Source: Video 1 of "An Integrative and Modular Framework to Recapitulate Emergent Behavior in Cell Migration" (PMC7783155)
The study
The authors film spheroids (closely packed 3D clusters) of the human glioblastoma cell line U87, track single cells, and build a cell-by-cell computer model of how colonies behave over time.

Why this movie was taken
It is part of the basic description of the migration assay, in which spheroids about 60–200 µm in diameter were compared; this one is an example of a smaller spheroid. Spheroids were grown for 5 days in low-adhesion plates in neural stem cell medium, then placed on a Geltrex-coated well in fresh serum-free medium and left about half an hour to attach. No drug treatment is mentioned for this movie. The line carries a nuclear H2B-GFP marker, but the frames shown are transmitted light (bright field) only, in a single grey panel, 10× magnification. One frame every 10 min; the printed clock (hours:minutes) runs from 00:00 to 22:50. Scale bar 100 µm.

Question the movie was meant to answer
How do the cells of a small spheroid behave, in shape, position and contact with each other, over about a day on this surface?

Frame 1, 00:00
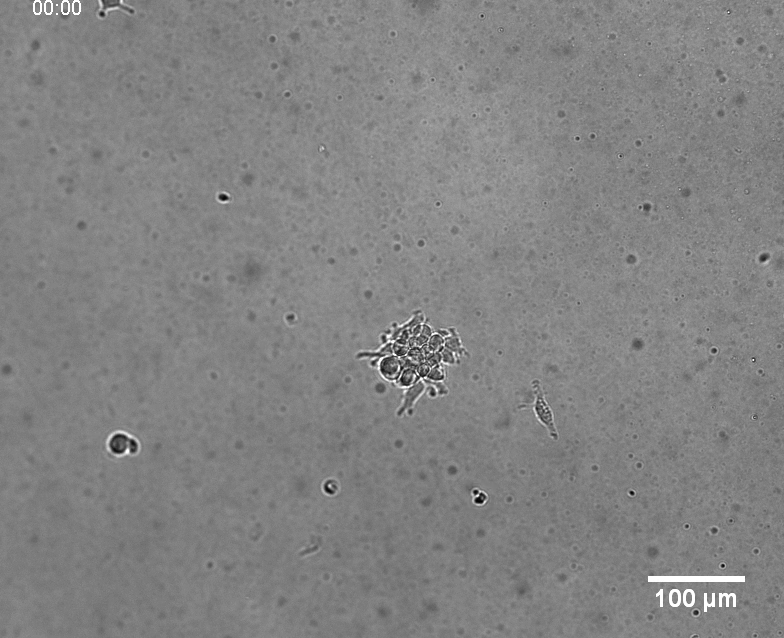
This small spheroid of U87 glioblastoma cells is changing from a cluster held together by cell–cell contacts into one whose outer cells grip a matrix. In the low-adhesion wells, the cells had little to hold but each other. Geltrex is a basement-membrane extract rich in laminin and collagen IV, which cells generally bind through integrins. In migrating cells, actin polymerisation pushes protrusions forward, new adhesions anchor them, and myosin contraction pulls the body along. Whether a cell leaves depends on the balance between this traction and its hold on neighbours, and the movie will follow that balance for about a day in serum-free medium without a reported drug.

Attachment has already begun. The core, roughly 65–70 µm across, still holds rounded, tightly packed cells, while cells at the rim extend flattened processes outward on several sides, so the first polarity is roughly radial. Probably only cells touching the matrix can spread yet, with those above or inside still waiting. A lone spindle-shaped cell nearby, with two tapered ends and a thin side branch, shows that a single cell can spread here without neighbours; its origin is unknown. The isolated round bodies may be unattached or dying cells; bright field alone cannot tell.

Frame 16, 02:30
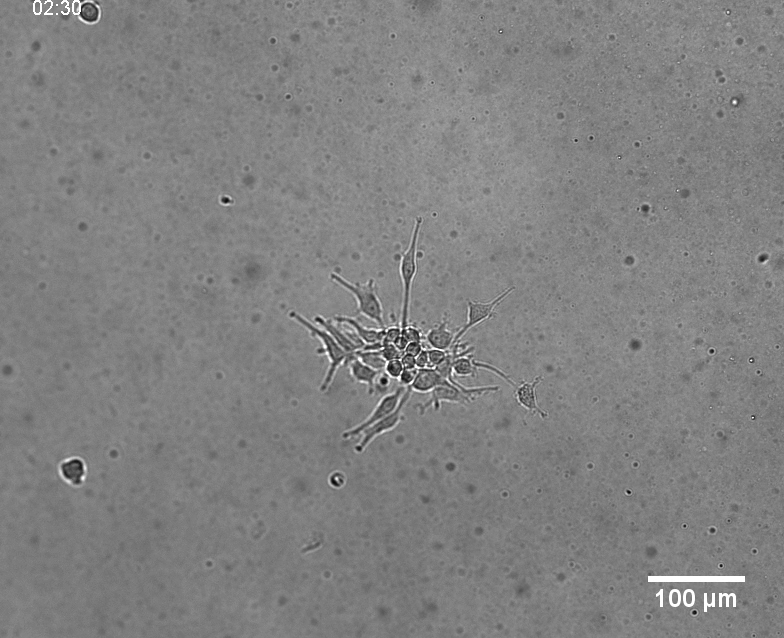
The spheroid is shifting from attachment to outward migration, with traction on the matrix now carrying whole cell bodies away from the core. The longest leader pushed its tip out about 65 µm in the first 80 minutes and roughly 30 µm in the next 70. Its body followed, leaving a thin tail that still reaches the core. Adhesion at the front probably holds while rear contacts release slowly, whether to neighbours or matrix. Most leaders point radially, likely because crowding leaves free matrix only on the outer side, though a gradient could do the same. On one flank, cells already splay sideways.

The rounded core has shrunk as the large round cell at its edge disappeared from view and more flattened cells surround it, consistent with inner or upper cells spreading once they reach matrix.

The lone cell met a long process from the spheroid at about 01:40, was round at that moment, then re-spread while apparently still touching it. It had also shortened at 00:20 without contact, so contact need not have caused the rounding.

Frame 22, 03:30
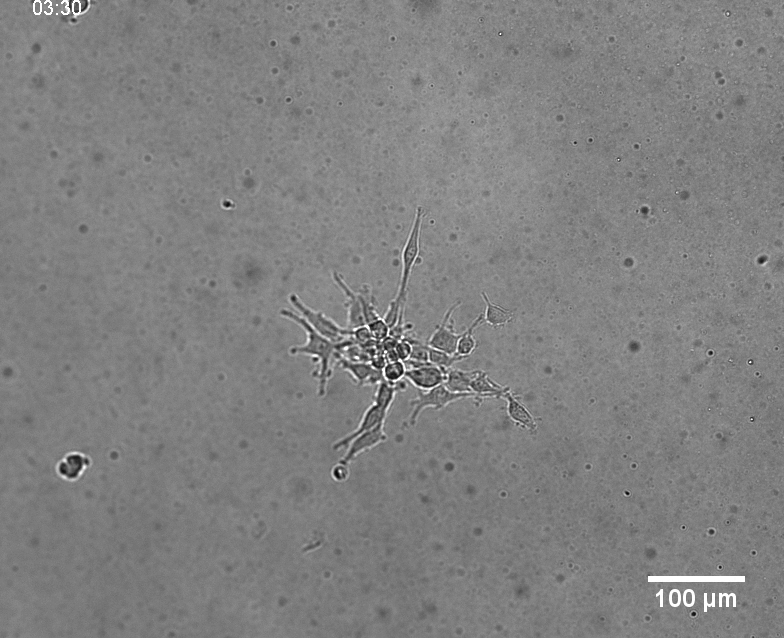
The spheroid is beginning to spread as short files of touching cells, with the second row now moving while some leaders slow. The longest leader advanced its tip only about 10 µm this hour, yet a cell stretches along the base of its tail. On the opposite flank, a neighbour of an established leader pushed its tip out about 35 µm and nearly drew level. Below the core, two side-by-side cells became staggered, with another body linking them to it. Followers may be using neighbours' tails as guides, or simply entering the space left behind.

The formerly lone cell has become elongated at the end of a chain leading from the core, so contact has persisted without visible repulsion. Another leader moved its body outward about 15 µm but lost its long front process, suggesting it is re-choosing direction.

Fewer rounded cells remain in the core, supporting continued recruitment onto the matrix. The distant isolated body changed lobes repeatedly without spreading; blebbing or a loosely attached cell pair could explain this.

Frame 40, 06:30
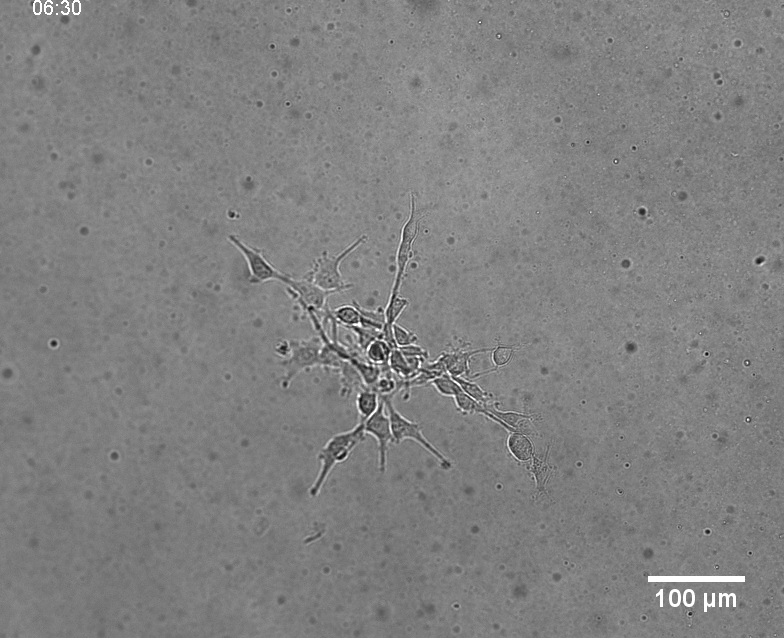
The spheroid is turning from a core with outgrowths into an open, branched network: bare matrix shows between files, and few rounded cells remain in the middle. Cells keep long contacts as they disperse, so traction is probably stretching neighbour attachments faster than it breaks them.

One leader advanced its tip about 90 µm in three hours, with others strung along its tail. The original longest leader gained only about 20 µm, and a follower climbed its tail until their bodies could no longer be separated. Along another chain, a dark rounded cell travelled roughly 80 µm outward over its spread neighbours by 05:50, which fits neighbours serving as tracks. It lay beside a smaller round cell until 06:00; by 06:20 neither could be told apart from fan-shaped cells there, while a larger, paler oval cell had rounded just ahead. So the large round cell now at the chain's end may be a different cell; rounding before division is possible but unproven.

Directions are also renegotiated: a flank cell bridged sideways to the lower chain, then sent a long process outward. A small round body ahead of that chain moved onto its leader and stayed with it, perhaps bound or engulfed. The distant lobed body drifted out of the field by 05:30, so it was probably unattached.

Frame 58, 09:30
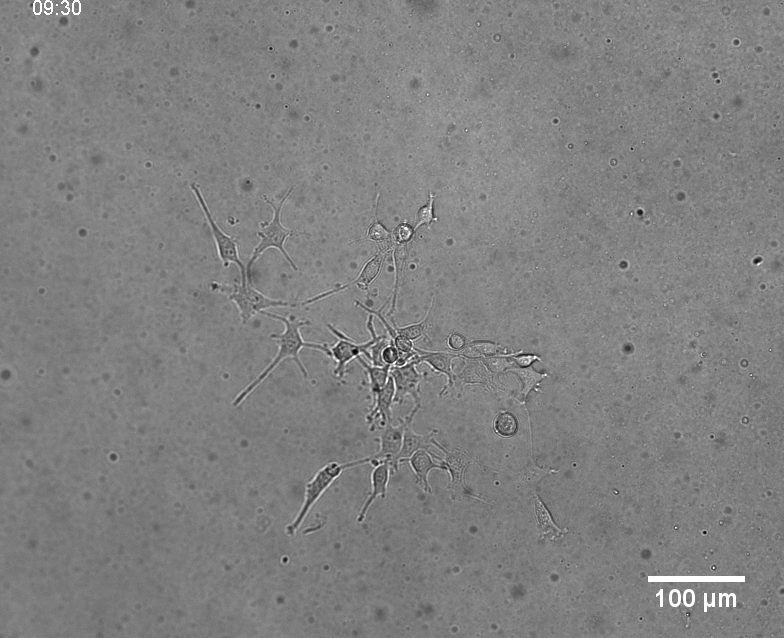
The network is now coming apart into small groups, so traction is probably breaking some of the cell contacts it had only stretched before. The lower group has pulled away from the core and keeps only thin links to it, while the upper-left cells have moved off as a cluster whose leader's tip gained roughly 65 µm. Separation is partly reversible: as one follower leaves the core to join the upper file, its long process points back toward that cluster and appears to touch it, bridging two streams.

On the lower-right chain, the leader has moved off alone, and the large rounded cell behind it has lost its neighbours. It has stayed round for hours without dividing, which weakens the earlier division idea; poor adhesion or stalled mitosis could explain it.

The upper leader advanced about 35 µm, then its long front disappeared between 09:00 and 09:30 as one of two side-by-side cells apparently rounded. Contact-induced retraction or early mitosis would fit.

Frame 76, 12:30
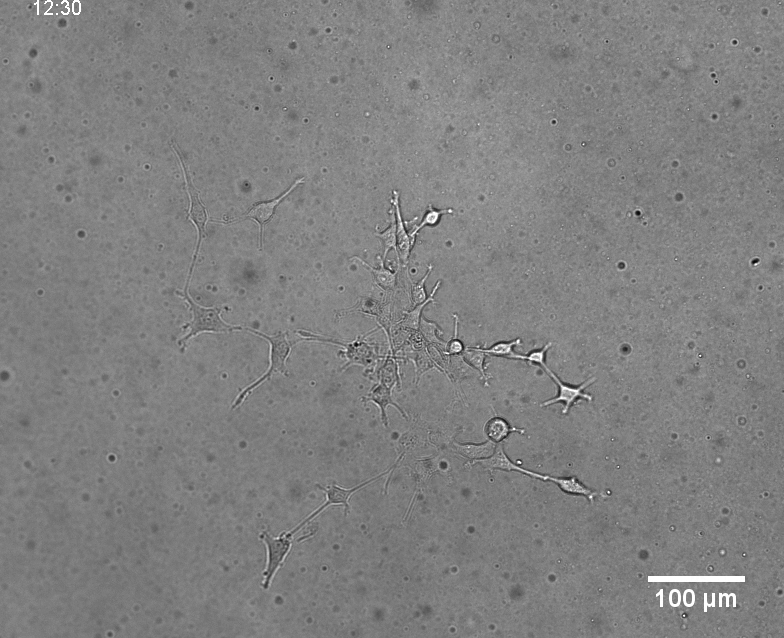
Separation is proving reversible: the cells keep dispersing but repeatedly rebuild contacts, so the colony is a network that stretches, breaks and rejoins. Between about 10:30 and 11:00 the right-hand stream was held to the core only by thin strands as it thinned toward single file. Core cells then flattened into fans toward its rear and had filled the gap by about 11:30. A rounded cell at the stream's rear stood free of both neighbours at 11:00 and was back against the stream by 11:20. Others filled the upper file into a nearly continuous column, so the core is still feeding outward streams. The process that bridged the upper file to the upper-left cluster was gone by 10:00.

The lone lower-right leader turned back, balled up by 11:30, was round at the tip of a neighbour's long process at 12:00, then elongated outward while still touching it. As its shortening began before visible contact, repolarisation need not require touch.

The upper cell that rounded at 09:30 re-spread by 10:00 without an obvious extra cell, favouring retraction over mitosis. The large round cell now shows small protrusions and touches a neighbour, consistent with a live, weakly adherent cell.

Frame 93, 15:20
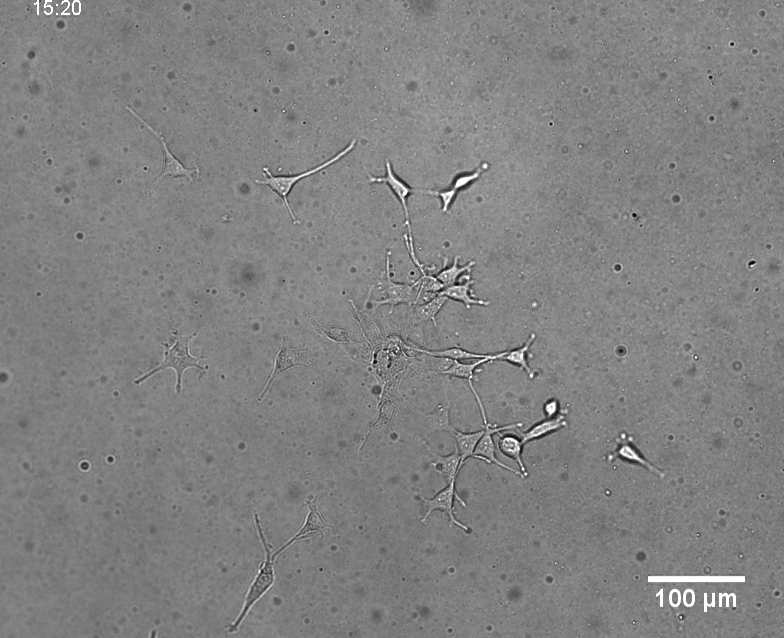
The colony is still losing contacts on its left flank and rebuilding them on its right, and one core cell has probably divided. In the lower core a cell rounded to about 26 µm by 13:40; at 14:10 two smaller round bodies, about 18 and 16 µm, lay side by side in its place, and both had flattened by 15:00. Mitotic rounding, cleavage and re-spreading fit best, although overlapping cells cannot be excluded without seeing the chromosomes.

The left-hand chain had come apart by about 14:00 into spread cells, so they can grip and polarise without neighbours; only the innermost touched a core cell again, from about 14:10 until shortly before 15:20. The lower-left pair lost its thread to the core, yet stayed joined as its front tip advanced roughly 50 µm.

On the right, the leader reached toward the large round cell at 13:30, left its own stream by 14:00 and now sits with the lower group, apparently with a small rounded cell that may have been its follower. That group's upward process has since met the right-hand stream. The large round cell elongated behind a process of about 35 µm at 12:50–13:20, then rounded again by 13:40, so it can polarise but does not stay spread. The lower-right chain's front cell detached by 12:50 and balled up at 13:00 and 13:30, elongating in between, before re-spreading by 14:10: probably repeated adhesion resets.

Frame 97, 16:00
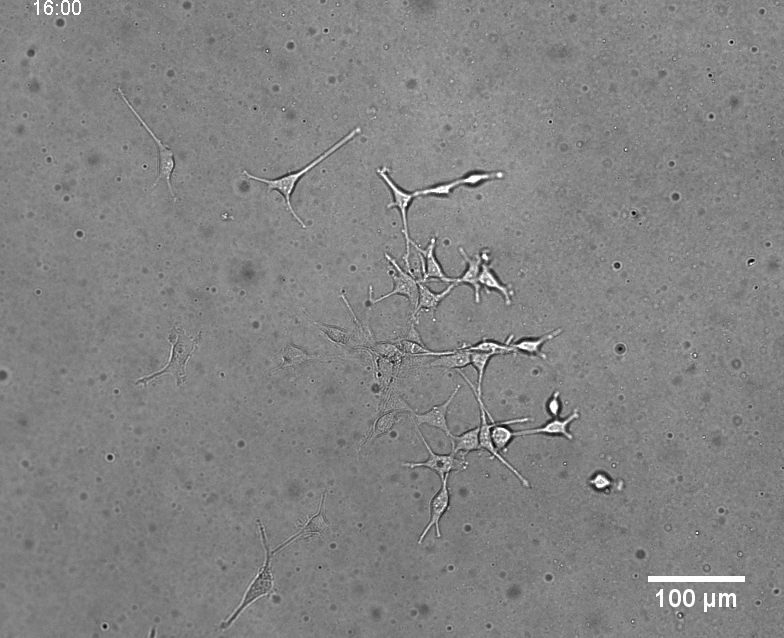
The cells are exchanging contacts quickly, and either partner can rebuild a broken one. The link between the right-hand stream and the lower group had parted by 15:30, and the lower cell's freed process swung aside. The stream's cell then pushed out its own process, reaching the lower group by 16:00. This fits repeated probing by neighbours only tens of micrometres apart.

Elsewhere traction opens the colony. The upper file's outer cells advanced about 25 µm, exposing matrix between cells joined by thin strands. The leader beside the large round cell now pulls away on a drawn-out tether.

The detached lower-right cell stretched to roughly 65 µm by 15:40, then collapsed toward its colony-facing end within 10 minutes. This repeated balling without a neighbour suggests its outer adhesions failed under contraction.

The left flank is not purely dispersing: one isolated cell retracted its outward tail and now reaches toward the core, so its polarity has reversed.

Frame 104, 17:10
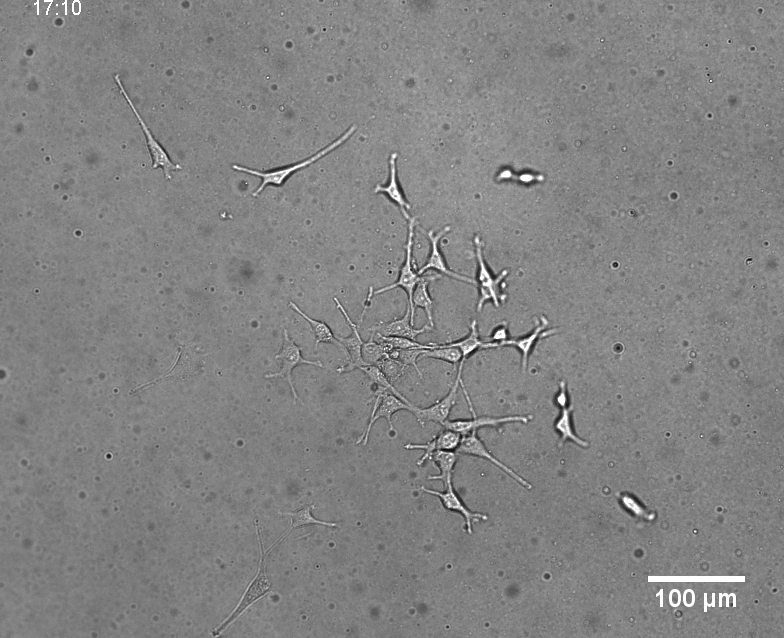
The right edge is now shedding small groups while inner cells replace the links they lose, so cells leave in pairs as well as singly. In the upper file, the junction behind the outer two cells parted between 16:20 and 16:30. They stayed together, shortened from roughly 65 to 50 µm, and ended well separated from the cell behind, which dropped its side branch. Their own contact probably outlasts their hold on the matrix.

The tether beside the large round cell broke around 17:00. The leader left with its small rounded partner, and the round cell shifted inward tens of micrometres within about 20 minutes, becoming elongated and losing some of its bright rim. Released tension or pulling neighbours could explain this; it may be flattening at last, still without division.

The detached lower-right cell re-spread and moved outward, while a right-hand stream cell balled up between neighbours. The process this stream had sent down to the lower group withdrew by 16:30, leaving a freed stub from below, but from about 16:20 an inner cell of that group met the stream and its link lasted to 17:10. Coupling has passed to another partner rather than been lost.

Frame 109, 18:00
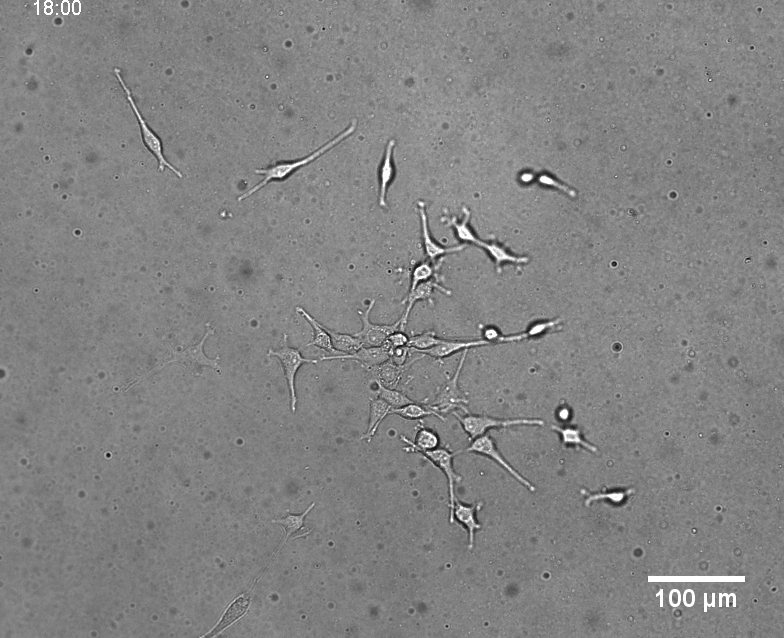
The colony is now working like an elastic network: when one link fails, both sides recoil, while slack elsewhere allows new contact. In the upper file, the link to the topmost cell parted between 17:20 and 17:30. That cell shortened to about 40 µm, then re-stretched to about 70 µm as a lone spindle, and the cells behind lost their long outward process and bunched toward the core. Stored myosin tension would explain recoil this fast.

Beside them, a compact body drew out into two joined cells. No rounding preceded this, so unpacking of overlapping cells is likelier than division.

On the left, a star-shaped cell's process now reaches the core, so dispersal there is partly reversing. The large round cell regained its bright rim by 17:20 and shifted about 20 µm inward, contradicting my suggestion that it was flattening. The detached lower-right cell balled up again at 17:50 and re-extended by 18:00, supporting repeated adhesion failure.

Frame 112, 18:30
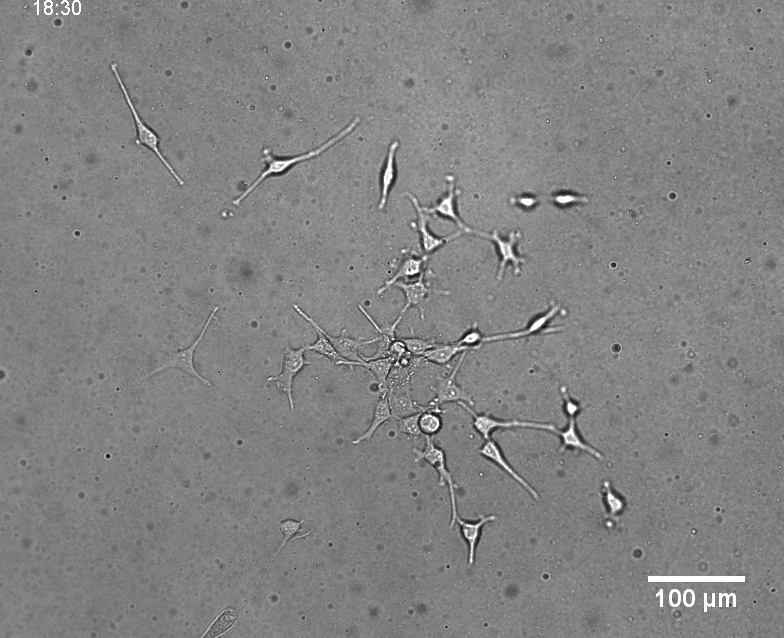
Small groups are now splitting into individually spreading cells, while contacts elsewhere are traded from one partner to another. The pair that left the upper file slowly drew apart: its rounded member elongated and a clear gap had opened by 18:20, so their contact did not outlast their hold on the matrix for long, as I had suggested. The two recently unpacked cells also separated, from about 45 to 80 µm, but a thin strand still links them, consistent with opposing traction.

The lower group's long process has reached the departed leader, rejoining it, and the leader's small partner is now elongating. Between 18:20 and 18:30 the star-shaped cell on the left lost its core-facing process but met a nearer neighbour, and a link within the lower group parted.

The detached lower-right cell collapsed again, this time withdrawing its colony-facing tail, so adhesions can fail at either end. The large round cell shifted inward about 15 µm, still without division.

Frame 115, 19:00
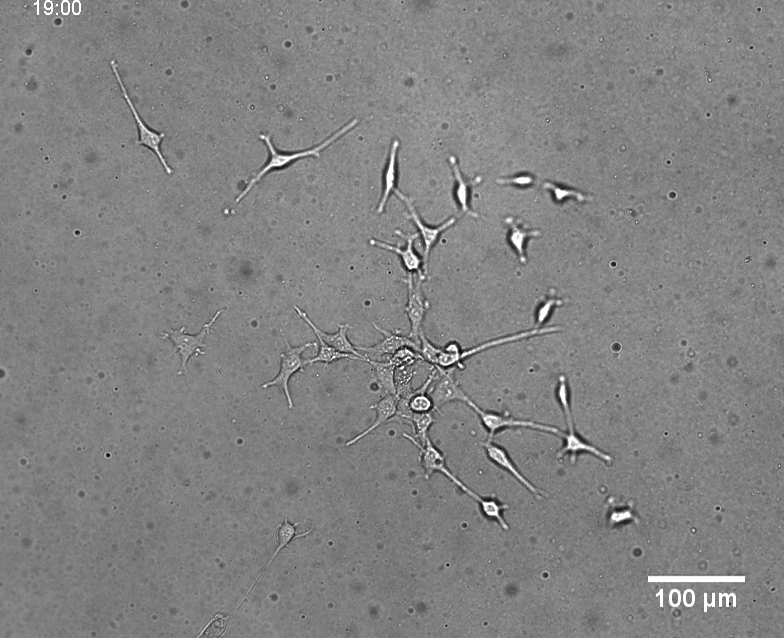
The upper file is splitting at its outer end while cells behind re-couple toward the core, so tension and contact are being redistributed rather than simply lost. The strand between the two recently unpacked cells had parted by 18:50; the outer cell was left alone with short protrusions, while the other straightened into a spindle. The branched cell behind them reached the lone topmost spindle by 18:50. Closer in, a follower stretched lengthwise and the column to the core filled in.

Below, the tail of the lower chain's front cell snapped from bent to straight between 18:40 and 18:50 and its body shifted about 20 µm, probably because the adhesion holding the bend let go. The far-left isolated cell kept its long processes until 18:50, then collapsed by 19:00, leaving a ragged outline.

The star-shaped cell lost its neighbour by 18:40 but regained it by 19:00. The large round cell moved roughly 20 µm inward and became oval with two inner bright patches; vacuoles or early division could fit, but I see no furrow.

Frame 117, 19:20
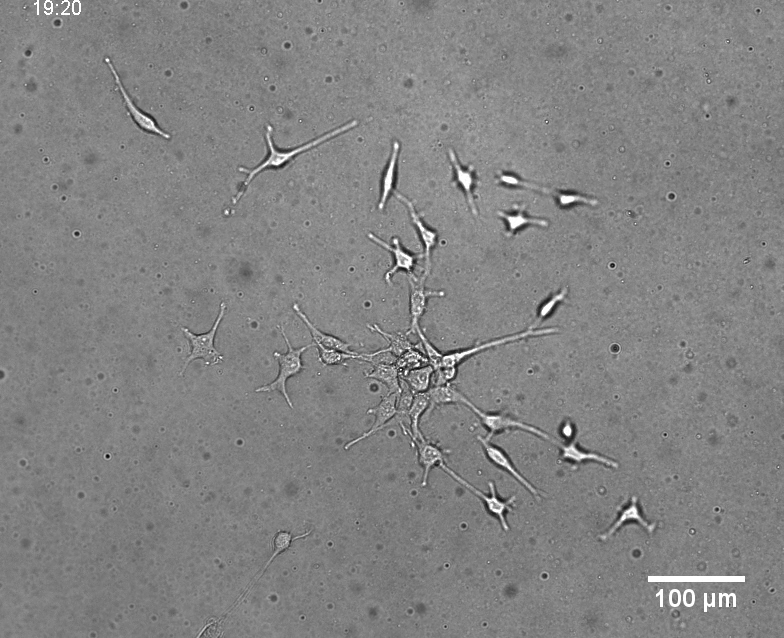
The last conspicuously rounded cells are merging into the core, while outer cells alternate between recoil and re-spreading. The large round cell kept its rim and two inner patches at 19:10, but by 19:20 a flatter, polygonal cell sits slightly further inward. The rounded body at the base of the right-hand long process dimmed too. Spreading against neighbours is likely, but rim loss reversed once before and crowding prevents me from excluding division.

The departed leader's small partner recoiled about 35–40 µm toward it after 19:10 and became compact, as if its outer adhesion failed while their connection held. Conversely, the detached lower-right cell re-spread into three arms, and the far-left collapsed cell rebuilt distinct processes, so neither collapse was terminal.

In the upper region, the departed pair reconnected through a thin strand by 19:10, making their split reversible. The branched cell behind lost its outer side branch but still reaches the topmost spindle, so it has become more elongated along that contact.

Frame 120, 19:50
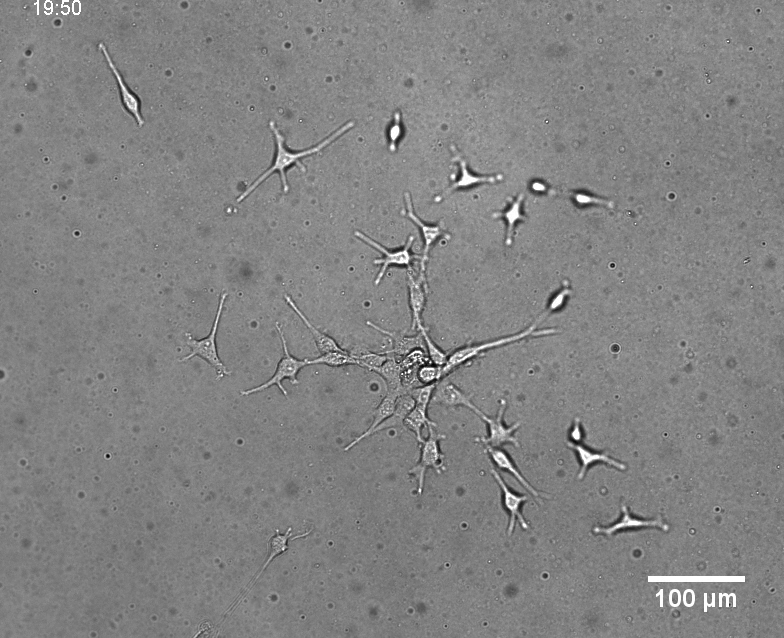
Long cell–cell bridges are failing one after another, and the cells they released either ball up or put out several new processes. In the lower chain, the bridge behind the front cell was gone by 19:30; the freed cell then extended a process back alongside a neighbouring spindle. The lower group lost its bridge to the departed leader by 19:40, and its cell became star-shaped, while the leader kept its small partner. Loss of one dominant, tension-bearing process probably lets actin-driven protrusion restart elsewhere.

The topmost spindle had detached and balled up toward its outer end by 19:40, then began re-extending. To its right, three cells joined in a row until 19:40; by 19:50 the middle one had compacted beside its outer partner, leaving the inner cell three-armed.

Within the core, a bright-rimmed round cell stands out again by 19:40, so my merging interpretation was premature; no furrow is visible. The detached lower-right cell has stayed spread.

